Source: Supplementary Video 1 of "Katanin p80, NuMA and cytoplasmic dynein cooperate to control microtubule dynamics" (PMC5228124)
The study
Mutations in KATNB1, which encodes p80, the non-catalytic subunit of the microtubule-severing enzyme katanin, cause severe human cortical malformations. The authors use purified proteins, cultured cells, mouse embryonic brains and patient-derived stem cells to ask how p80 relates to dynein, NuMA and microtubules.

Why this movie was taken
It is the dynein-only condition of a cell-free microtubule gliding assay, the reference for movies in which normal or mutant p80 is added. Cytoplasmic dynein purified from porcine brain is adsorbed onto the floor of a BSA-precoated flow chamber. Taxol-stabilised microtubules, sparsely labelled with the fluorescent dye TMR (labelled to unlabelled tubulin mixed 1:40), are introduced in buffer with 1 mM ATP and an oxygen scavenger at 37 °C. No p80 is added. Single panel, fluorescence microscopy, 100x objective; microtubules are white and dynein is not visible. Scale bar 10 µm. Frame interval and total duration are not stated; no clock is printed.

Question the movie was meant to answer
What do microtubules do on a dynein-coated surface with ATP when nothing else is added?

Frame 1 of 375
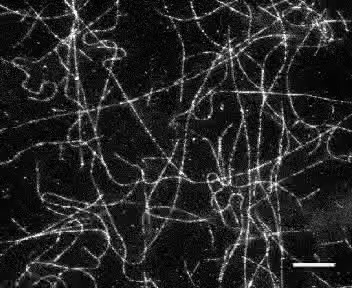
The system is a gliding assay stripped down to motor, track and fuel. Cytoplasmic dynein is fixed to the chamber floor and binds microtubules through its microtubule-binding domains. With ATP, its AAA+ ring cycles and each motor steps toward a microtubule's minus end. Because the motor cannot travel, the filament should be driven the other way, plus end leading. Taxol suppresses growth and shrinkage, so a displaced filament would indicate transport rather than polymerisation. The sparse TMR-tubulin gives each lattice a speckled pattern, and those speckles can serve as fixed marks for telling sliding from end changes. The movie asks how dynein alone moves microtubules, the baseline against which p80 will be judged.

At the start, a dense, crossing network of microtubules lies in focus along the floor, many of them tens of micrometres long, so they are evidently held near the surface, presumably by dynein. Some run nearly straight, while others are bent into hairpins and loops only 2–3 µm across. Microtubules are too stiff for thermal motion to bend them that tightly, so something has loaded them: dynein pushing filaments whose front is stuck, or flow during loading. The bends alone cannot decide this, because the companion movie with p80, where filaments hold still, opens with similar folds. A single frame shows neither movement nor polarity, so active gliding remains to be shown.

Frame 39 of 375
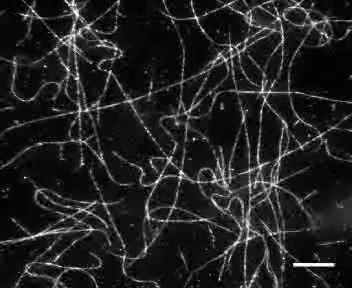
Dynein is now clearly transporting microtubules. Several filaments slide along their own length by roughly 5–7 µm. One in the lower centre pushes its tip forward from a hairpin whose bend stays put, as expected when fixed motors thread a filament along its path. At centre-right, a microtubule's outer end withdraws while its inner part extends the opposite way, which favours sliding over end growth. Even long, straight filaments glide: their outlines hardly change, but their speckles drift along them at about 0.05–0.17 µm per frame. Neighbours move in different directions, consistent with randomly oriented polarity and against a common flow. Without a frame interval, I cannot give a speed per second.

Transport is not universal. Some short filaments and a few long ones keep their speckles in place, probably held by inactive or rigor-like dynein. Near the centre, one small ring roughly doubles in width, and a blurred hairpin opens into a larger loop, probably because rear motors push faster than the front can advance. At the left, a serpentine filament relaxes into a smooth U, so stored bending is also released, perhaps as surface attachments let go.

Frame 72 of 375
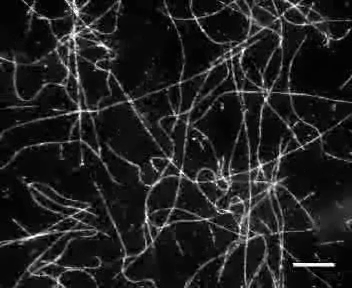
Dynein keeps pushing microtubules along their own axes. The centre-right filament has moved roughly another 7 µm, its outer end withdrawing as its inner part advances, so this transport is sustained. A short microtubule in the lower centre shifts about 3 µm with little change in length, which is translation rather than end growth. Long, straight microtubules keep their outlines, yet speckles still drift along most of them at about 0.1 µm per frame, so an unchanged line does not mean a held filament. A few, such as the diagonal descending toward the centre and some short filaments, show no drift; they may be held by inactive motors, or by motors pulling on both sides of a crossing.

Where advance is blocked, force goes into bending. Near the central ring, upright filament ends draw down as a coil about 2–3 µm wide appears below them, and the neighbouring folds tighten into a compact knot, probably because motors behind keep feeding in a filament with a stalled front. Elsewhere stored bending is released: a ring at upper right opens, and the U-shaped filament at left loses its terminal curl. Dynein alone therefore both slides and buckles microtubules here.

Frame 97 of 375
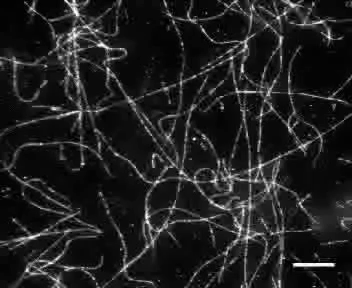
Dynein's push is now producing new buckles, while other microtubules slide free and lose their bends. Among the crossed filaments at upper left, a hairpin about 2 µm across pushes sideways by several micrometres and persists, as expected when motors behind a stalled segment keep feeding length forward. Beneath the central ring, the coil spreads into further folds, so its filament is probably still held ahead of active motors.

Elsewhere the path is clear. The U-shaped microtubule draws its free arm back by roughly 4–5 µm while its bend stays in place, and the short one in the lower centre moves another 2–3 µm at similar length. A long, upright filament in the lower centre draws its trailing end along its course with its speckles moving in step, so its whole lattice is sliding. The kinked filament left of centre straightens, probably because one end is pulled or an attachment lets go. At right, a long filament's top end withdraws while its lower part curves inward, perhaps after losing its hold.

Many other long filaments keep their outlines but still slide along them. Their beaded look sharpens abruptly with the image, so it is no evidence of severing.

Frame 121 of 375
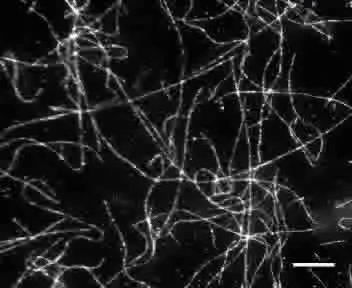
Dynein keeps threading microtubules along curved paths, and length that cannot move forward is stored as bends. In the lower centre, a long filament draws its trailing end forward steadily by about 2–3 µm along its existing course, as expected when many motors share the work. The long arched filament at left also withdraws its inner end, by roughly 4 µm. Crossing it, another long microtubule sharpens into view from the field edge, its front curling into a hook against the lower end of an upright filament. Its far part was already faintly visible, so it has probably settled onto the floor rather than glided in.

Beneath the central ring, the upright ends have disappeared into the coil and the folds below spread into broader arcs. This supports continued feeding against a stalled front, although the crowding prevents tracing one filament throughout. At right, the curling filament withdraws its top end further as its lower part turns inward to meet a neighbour's advancing tip; sliding along the curve now seems likelier than simple loss of hold.

The hairpin at upper left persists, while a sharp fold at lower left opens into a rounded one. The abrupt late refresh of the image makes that opening's timing unreliable.

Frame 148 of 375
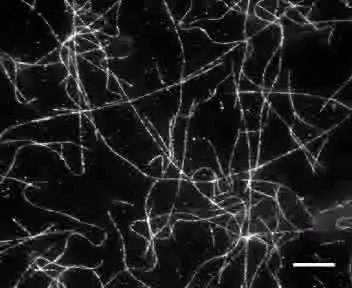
Dynein keeps hauling microtubules along their length, and some stored bends now come undone. At left, the hairpin microtubule steadily draws its free arm back around its bend, losing most of the arm, and the arched filament above withdraws its inner end another 3–4 µm. The lower-centre filament continues the same way, its trailing end moving 2–3 µm along its existing path. At right, the curling filament's top end follows by about 4 µm, strengthening the case for sliding along the curve.

The upper-left hairpin fades to a faint out-of-focus blur, so its loop has probably lifted off the floor or unfolded. The central coil also loses its closed outline, while one upright filament straightens and withdraws its outer end. Whether the coil unwound, left focus or broke is unclear, because the image refreshes abruptly; its broken look is no evidence of severing.

Buckling continues elsewhere: a new bend bulges sideways in the lower centre, and below it another filament starts to bow out where it crosses the gliding one. Most long filaments that hold their outlines are still sliding along them; only a few are truly held.

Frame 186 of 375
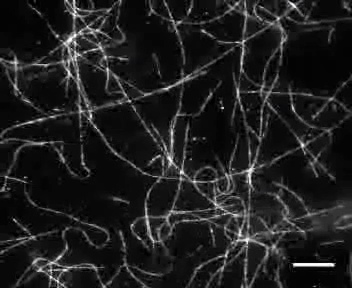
Dynein is still feeding microtubule length into stalled regions. At the centre, the upright filament draws its free end down by about 4 µm as a tight, hook-shaped coil re-forms beneath it. This makes breakage or lasting unwinding of the earlier coil less likely: that site still stores length. At lower left, the long curved microtubule withdraws its rear end while its far part deepens into an S-bend, probably because motors behind outpace a resisting front. In the lower centre, a filament crossing the gliding one bows outward by another 3–4 µm into a broad loop, its outer side blurring, so it is probably compressed and partly lifted off the floor.

Elsewhere the motors find a clear path. The lower-centre filament pulls its trailing end another 5 µm along its course, while its front part runs straight on past that crossing. The arched filament at left withdraws its inner end by about 7 µm. At right, the curling microtubule continues top end last, while a neighbouring tip glides past their crossing, so a crossing need not block transport. Most long filaments also slide in place along unchanged lines, so sliding, buckling and stalling still coexist with dynein alone.

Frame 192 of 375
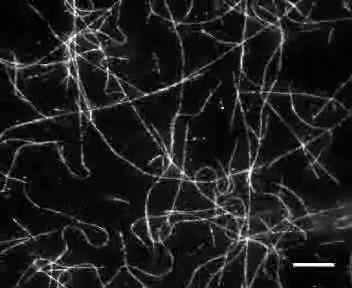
Dynein advances the network only slightly over these few frames, with the same mix of sliding and stalling. At the centre, the upright microtubule above the hook draws its free end down by another 1–2 µm while the hook keeps its place, so motors there are probably still feeding length into a held segment. Just to its right, a filament tip below the bright crossing pushes out by about 2 µm and veers away from the long upright microtubule beside it. This suggests that the filaments there slide independently rather than as a fixed bundle. At right, the end of a straight diagonal filament also moves forward by about 1 µm.

The blurred outer side of the bowed lower-centre filament returns as a sharp, continuous loop. That part was therefore intact, and it had probably lifted off the floor before settling back within reach of the motors. The trailing end of the gliding filament that crosses it moves less than 1 µm meanwhile. Most long filaments and the central ring keep their outlines, which sliding along their own course would not change.

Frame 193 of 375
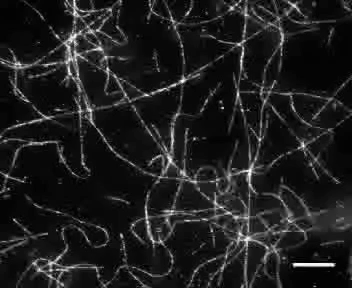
Dynein probably did not surge here. Several microtubule ends shift at once, but over a single frame and together with an abrupt image refresh, so these steps most likely show gliding that built up over earlier frames. My last note, which called the advance only slight, may therefore have understated the movement.

The shifts themselves fit continued transport along existing paths. The left-hand filament with the rounded hairpin has its rear end about 3 µm further along its course while its bend holds, and the curling microtubule at right has lost another 2 µm or so from its top. An upright filament left of the central ring also draws its free end down by nearly 2 µm. These withdrawals run in different directions, still against a common flow.

The folds beneath the ring look fainter and interrupted, but the same refresh makes many filaments beaded, so neither unwinding nor severing can be inferred. Most long filaments keep their outlines, which does not show that they are held.

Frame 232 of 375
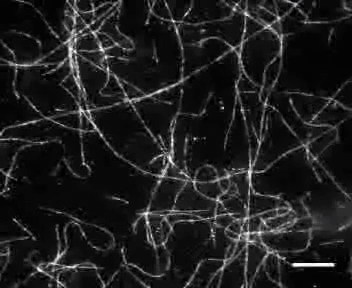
Dynein now coils microtubules most strongly in the crowded lower-right crossing. Filaments there fold gradually into flattened, nested loops several micrometres across, most of them forming late in the interval. Motors are probably driving length in from behind while crossings or rigor-like motors hold the front.

The central site shows the same thing: the upright filament steadily draws its free end down by 7–8 µm into the coil, where rounded loops now show clearly beside the persistent ring. The ring itself is not stalled, because speckles travel round it while its outline stays put. The interrupted look in my last note was probably loss of focus, not breakage. Near the top, a nearly straight free segment bows into an arch, another sign of compression.

Unobstructed filaments keep gliding. The straight diagonal one at right and an upright one above the coil each advance their tips by 4–5 µm, and at left a curved filament's tip moves about 6 µm. The lower-left hairpin's rear end follows by roughly 4 µm around a bend that creeps outward. Many long filaments slide without changing their outlines, and only a few show no drift.

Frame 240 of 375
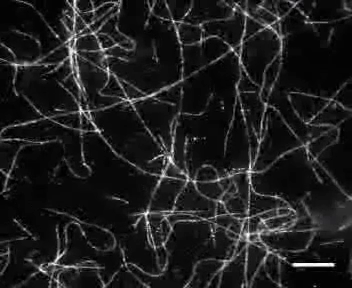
Dynein makes only modest further progress over these few frames, and sliding and force storage continue side by side. At the lower-right crossing, the nested folds tidy into a smoother, elongated outer loop, so the motors are probably still feeding length in there while the bend rounds off under its own stiffness. Below it, a sharp corner likewise swings outward by 1–2 µm into a rounded arch, consistent with compression from behind.

Free ends keep gliding by 1–2 µm: a tip left of the coil pushes outward, the upright filament above it advances, and the lower-left hairpin draws its rear end further along its path. The upright filament feeding the central coil barely moves, so its supply has paused or stalled. The ring's right side and neighbouring loops look weaker and more angular, but a change of focus could explain this. Most long filaments keep their outlines, as they would even while sliding along their own line.

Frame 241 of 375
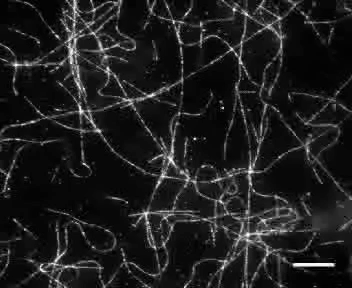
Dynein probably did not accelerate here: many microtubules shift in one frame as the image refreshes abruptly, so these steps most likely sum gliding from earlier frames. At right, the curling filament's top end has followed its path by about 4–5 µm. The lower-left hairpin has also lost about 1 µm of rear arm while its bend stays put, so motors there still thread filaments along existing curves.

Beneath the central ring, a small closed coil about 2–3 µm wide and a broader arc below it are now distinct, so stored length persists there, although when they formed is unclear.

At the lower-right crossing, the upper filament now appears to end short of the nested loops, and the arch below separates from a short segment beside it. My last note may therefore have joined different filaments into one outer loop and one arch. With beading across the field, these gaps are not evidence of severing. Most long filaments keep their outlines, which sliding along their own line would not alter.

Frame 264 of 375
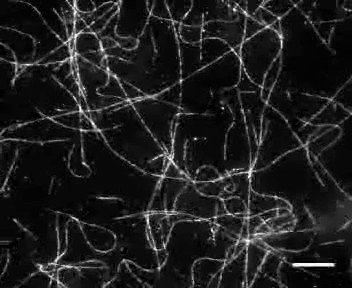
Dynein now buckles a microtubule in the open right-centre region. Its tip, which had been advancing steadily, stops at about frame 245, and the speckles behind the tip stop with it; the shaft above, almost straight before, then folds into a kinked course with a loop above, the bend showing by mid-interval. Motors are probably still pushing length toward a pinned tip, making this a clearer case of compression than the crowded coils, although the loop is too faint to prove one continuous filament.

Elsewhere transport is unobstructed. At left, a gently curved microtubule withdraws its rear end by about 3–4 µm as its opposite tip advances by roughly 5–6 µm, the paired displacement expected of sliding. Beside it, the blurred stretch between a horizontal filament and the nearby hook comes back into focus, displaced toward the upright filament, so it had probably lifted off the floor. In the lower centre, a horizontal filament moves its tip outward by 3–4 µm.

Stored bends persist: the central ring and arcs remain, though the small coil looks less closed, and the lower-right nested loops stay folded. The large lower-left loop and most long filaments keep their outlines, but many carry moving speckles and so are sliding in place.

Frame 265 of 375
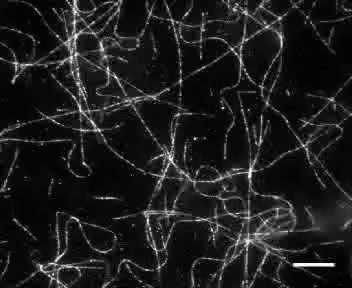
Dynein probably made no sudden push here: many microtubules change at once in a single frame as the image refreshes abruptly, so the differences mostly reveal where gliding had already taken them. In the right-centre, the kinked filament now joins the long microtubule descending from above through a clear sideways fold, while its lower end holds. That strengthens the case for compression, with motors along the upper stretch probably feeding length toward a stalled tip, although two overlapping ends are not excluded.

At lower left, a closed loop roughly 5–6 µm wide is now distinct in the crossing, so length is probably being stored there too.

At lower right, the arch's upper limb fades and its end now points at a short, immobile microtubule that already lay beside it, so this alignment is probably chance and says nothing about continuity. Most long microtubules keep their outlines, including those crossing at upper left, but an unchanged outline cannot tell a held filament from one sliding along its own line.

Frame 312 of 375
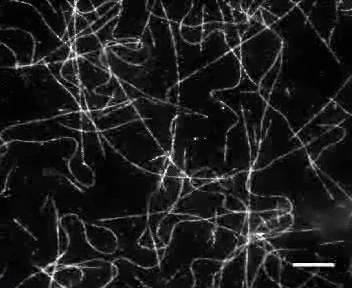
Dynein now compresses the long diagonal at mid-left. A stretch near its centre, straight at first, dips sideways by about 2 µm by mid-interval, then bows further and blurs, while its far end bends round at the field edge. Its speckles had been sliding along it, so motors are probably driving length into a resisting part, which lifts partly off the floor.

A short microtubule at lower left turns and carries its rear end roughly 9 µm. More of its front comes into focus as it goes, so it was probably held only loosely, partly off the floor. The adjacent horizontal filament again runs unbroken into the hook; its speckles move toward the hook at about 0.15 µm per frame while the tip stays against the upright filament, and the bend bulges 2–3 µm outward, so its motors feed the hook.

The kinked right-centre microtubule pushes its fold about 3 µm sideways while its lower tip holds, strengthening the case for compression of one continuous filament. In the upper-left crossing, a flattened hairpin gains a broader loop from mid-interval, so force is stored there too. The central ring fades, perhaps out of focus.

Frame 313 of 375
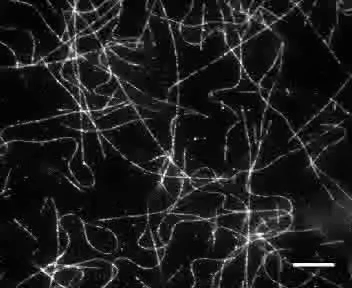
Dynein probably did not make a sudden stroke here. Most microtubules keep their places across this single frame while the image refreshes abruptly, so the differences mainly show where earlier gliding had left them.

At mid-left, a faint arc now dips below the diagonal's old line between its two sharp pieces. That fits a compressed filament whose bowed middle lies partly out of focus, rather than two filaments drawing apart. In the right-centre, a gap of about 3 µm interrupts the fold above the lower segment, whose tip is still held. The two were joined one frame earlier, so lost focus or image quality is likelier than a real separation, although two overlapping filaments remain possible.

At the central site a rounded arch is distinct again, so length stored there persists and the fading was probably focus or image quality. The upper-left hairpin keeps its folded limbs, but its broader loop no longer closes. With beading everywhere, none of these gaps shows severing.

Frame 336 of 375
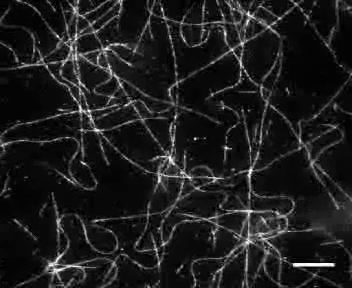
Dynein keeps compressing the long mid-left diagonal. The bowed stretch between its two straight pieces emerges early in the interval and sharpens steadily, until it runs from the right piece's turned end round to the left piece, about 4 µm off the original line. The buckle had probably risen off the floor and has since been pulled down by motors, although two overlapping ends are not fully excluded.

Just below, a gently curved microtubule moves its rear end and tip the same way by about 4–5 µm, so it glides without changing length. A neighbouring tip advances 3–4 µm past the long upright microtubule, and one at upper right about 3 µm. The straight diagonal at right kinks late where it meets another filament, so that crossing may be resisting its front.

At lower right, the flattened loops draw into a tighter coil. In the right-centre, a faint limb now bridges much of the gap in the fold, which favours a stretch out of focus over a real separation.

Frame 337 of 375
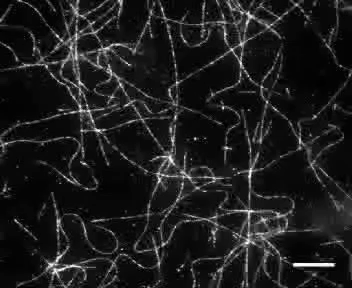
Dynein probably made no sudden stroke here: most microtubules hold their positions across this single frame while the image refreshes abruptly, so the differences mainly show where earlier gliding had left them.

The clearest gain is in the right-centre. The upper microtubule's sideways fold now turns back and runs into the lower segment as one S-shaped path, with the lower tip still held. The gap was therefore probably a blurred stretch or one off the floor. One filament compressed by motors against a stalled tip is the best reading, although two overlapping ends remain possible.

The straight diagonal at right keeps its kink at the crossing, supporting a resisted front. The mid-left diagonal's right piece keeps its curved end and still joins the left piece through the bowed stretch, though more faintly, so the buckle persists. At lower right the wide hairpin and nested loops hold their stored length. Widespread beading still gives no evidence of severing.

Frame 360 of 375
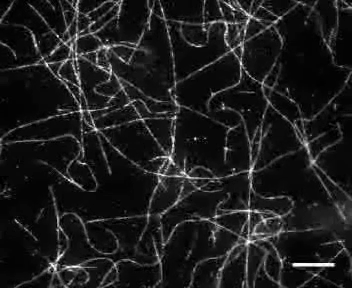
Dynein keeps sliding microtubules, and some connections change as they pass. At left, a steep filament below the crowded crossing advances its tip by about 2 µm, and the upright one at lower left moves its end roughly 1.5 µm. In the right-centre, the straight upright microtubule draws its end down until it meets the outer bend of the fold, so the two only seem to join. The lower segment and its held tip keep their place, and a gliding diagonal's tip reaches them from the left. The fold stays closed for most of the interval, then its inner limb fades late. One compressed filament remains the better reading; the limb may have lifted off the floor, and a break at that tight bend is not excluded. Elsewhere, pinned tips with strong bends are where gliding microtubules break, without any severing enzyme [PMC9719553].

At right, the kink persists, and another filament appears from above and joins the crossing by about frame 355, far faster than the gliding around it, so it probably settled onto the floor. The crossing brightens as the strands draw together there.

In the lower centre, the loop's base vanishes by mid-interval while its left limb dims, suggesting lift-off or withdrawal, though neither is proven. The lower-right nested loops still store length.

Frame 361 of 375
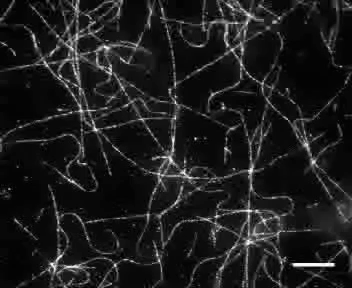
Dynein probably did not surge here. Most microtubules hold their positions across this single frame while the image refreshes abruptly, so the differences mainly show where earlier gliding had left them.

The clearest gain is below the central ring, where the flattened arc now runs on into the curl beside it, which leads down toward the lower-right crossing. Length stored at these two sites may therefore belong to one serpentine microtubule fed by motors, although two overlapping ends would look the same. At lower left, nested loops about 7 µm wide are now distinct in the crossing, supporting continued coiling there. The hook above has lost roughly 3 µm of its free end, which is probably withdrawal along its curve, as the same end has been retreating along it steadily.

In the upper-left crossing the serpentine folds and straight filaments keep their layout. That does not mean they are held: sliding along their own lines would leave the layout unchanged. Newly interrupted bends there, like the beading across the field, give no evidence of severing.

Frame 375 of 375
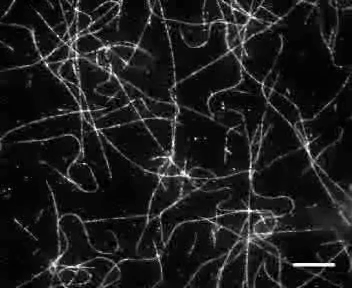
Dynein is still sliding microtubules as the movie ends. The steep filament below the crowded crossing advances its tip by about 1 µm, and the upright one at lower left moves its end roughly 1.5 µm. The right-centre fold deepens by about 2 µm until it meets the diagonal filament, and a faint, out-of-focus limb still links it to the strand beside it. That favours one compressed filament partly lifted off the floor, although a break at the bend, with a freed end gliding on, is not excluded.

Beneath the central ring, the upward-curving link fades late as a straighter path to neighbouring folds becomes clear. My serpentine reading is therefore uncertain: the bend may have released, or overlapping filaments separated. At lower right, the squared outer loop gives way to a tighter, rounder coil, so motors are probably still feeding length there.

For this dynein-only baseline, transport is the rule: most long microtubules slide, many without changing their outlines, while buckling, release and stalling occur where a front is blocked. Nothing demonstrates severing, and without a frame interval no speed per second can be given.

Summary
Surface-bound dynein uses ATP to step toward microtubule minus ends. Because the motors are fixed, the filaments should slide plus end leading. Times are frame numbers only, since no interval is given.

At frame 1, a dense network, already bent in places, lies along the floor. By frame 39, filaments glide along their own axes in different directions, which argues against flow. Speckles in the lattice move with the ends: one lower-centre microtubule carries its trailing end and speckles together for about 36 µm, at a nearly steady 0.11 µm per frame (frames 1–335). Most long filaments whose outlines hardly change also slide, at about 0.05–0.17 µm per frame. Transport continues to frame 375.

Where a front stalls, motors probably keep feeding length in from behind. The clearest case is at right-centre, where an advancing tip stops near frame 245 and the shaft behind it folds (frames 245–375). A long diagonal at mid-left buckles the same way (276–336), and a hook at left bulges against its held tip (265–337). Coils form near the central ring (39–72, re-forming by 186), and loops form at lower right (193–240) and tighten by 375. Other bends open or release (39–148). Only a few filaments, including a long diagonal and one short lower-left filament, show no drift. Several apparent joins and breaks remained ambiguous because focus and abrupt image refreshes altered filament continuity.

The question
With dynein and ATP alone, most microtubules glide smoothly along their lengths; a minority stay held, and some buckle or coil where their front is blocked. The movie answers this clearly in kind and partly in quantity. Gliding runs throughout at similar rates per frame, so motor activity does not visibly run out.

Speed per second cannot be given without a frame interval, and polarity is unmarked, so minus-end-directed force is inferred. This movie has no ATP-free or dynein-free control. In the paper's companion movie with p80, filaments are bent too but their speckles stay still, so neither stage drift nor the recording produces the motion seen here. Nothing demonstrates severing; a mechanical break at the right-centre fold is possible but not shown.

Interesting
First, several filaments are threaded around bends that stay nearly in place, such as the lower-left hairpin (frames 100–361) and even the central ring, round which speckles keep travelling. A standing loop is therefore not proof of a stall. Closely spaced motors may hold each filament to its existing path. I am confident of the threading but less so of the cause. Varying dynein density would test it.

Second, bright crossings with radiating filaments become prominent, at lower right by about frame 130 and left of the central ring by about 150. Dynein clusters or bridging motors might gather microtubules there, but chance overlap or jamming could look the same. My confidence is low. Polarity-marked microtubules, labelled dynein and lower filament density would distinguish these.

Third, a pinned tip turns steady gliding into a fold within a few frames, while held and gliding filaments lie side by side. In kinesin gliding assays, most breaks of taxol-stabilised microtubules follow such pinning and need no severing enzyme [PMC9719553]. Local rigor-like or inactive dynein could be the pin. My confidence is moderate for the pinning and low for its cause. Removing inactive motors by microtubule affinity purification, or titrating ATP, should change how often tips stall.

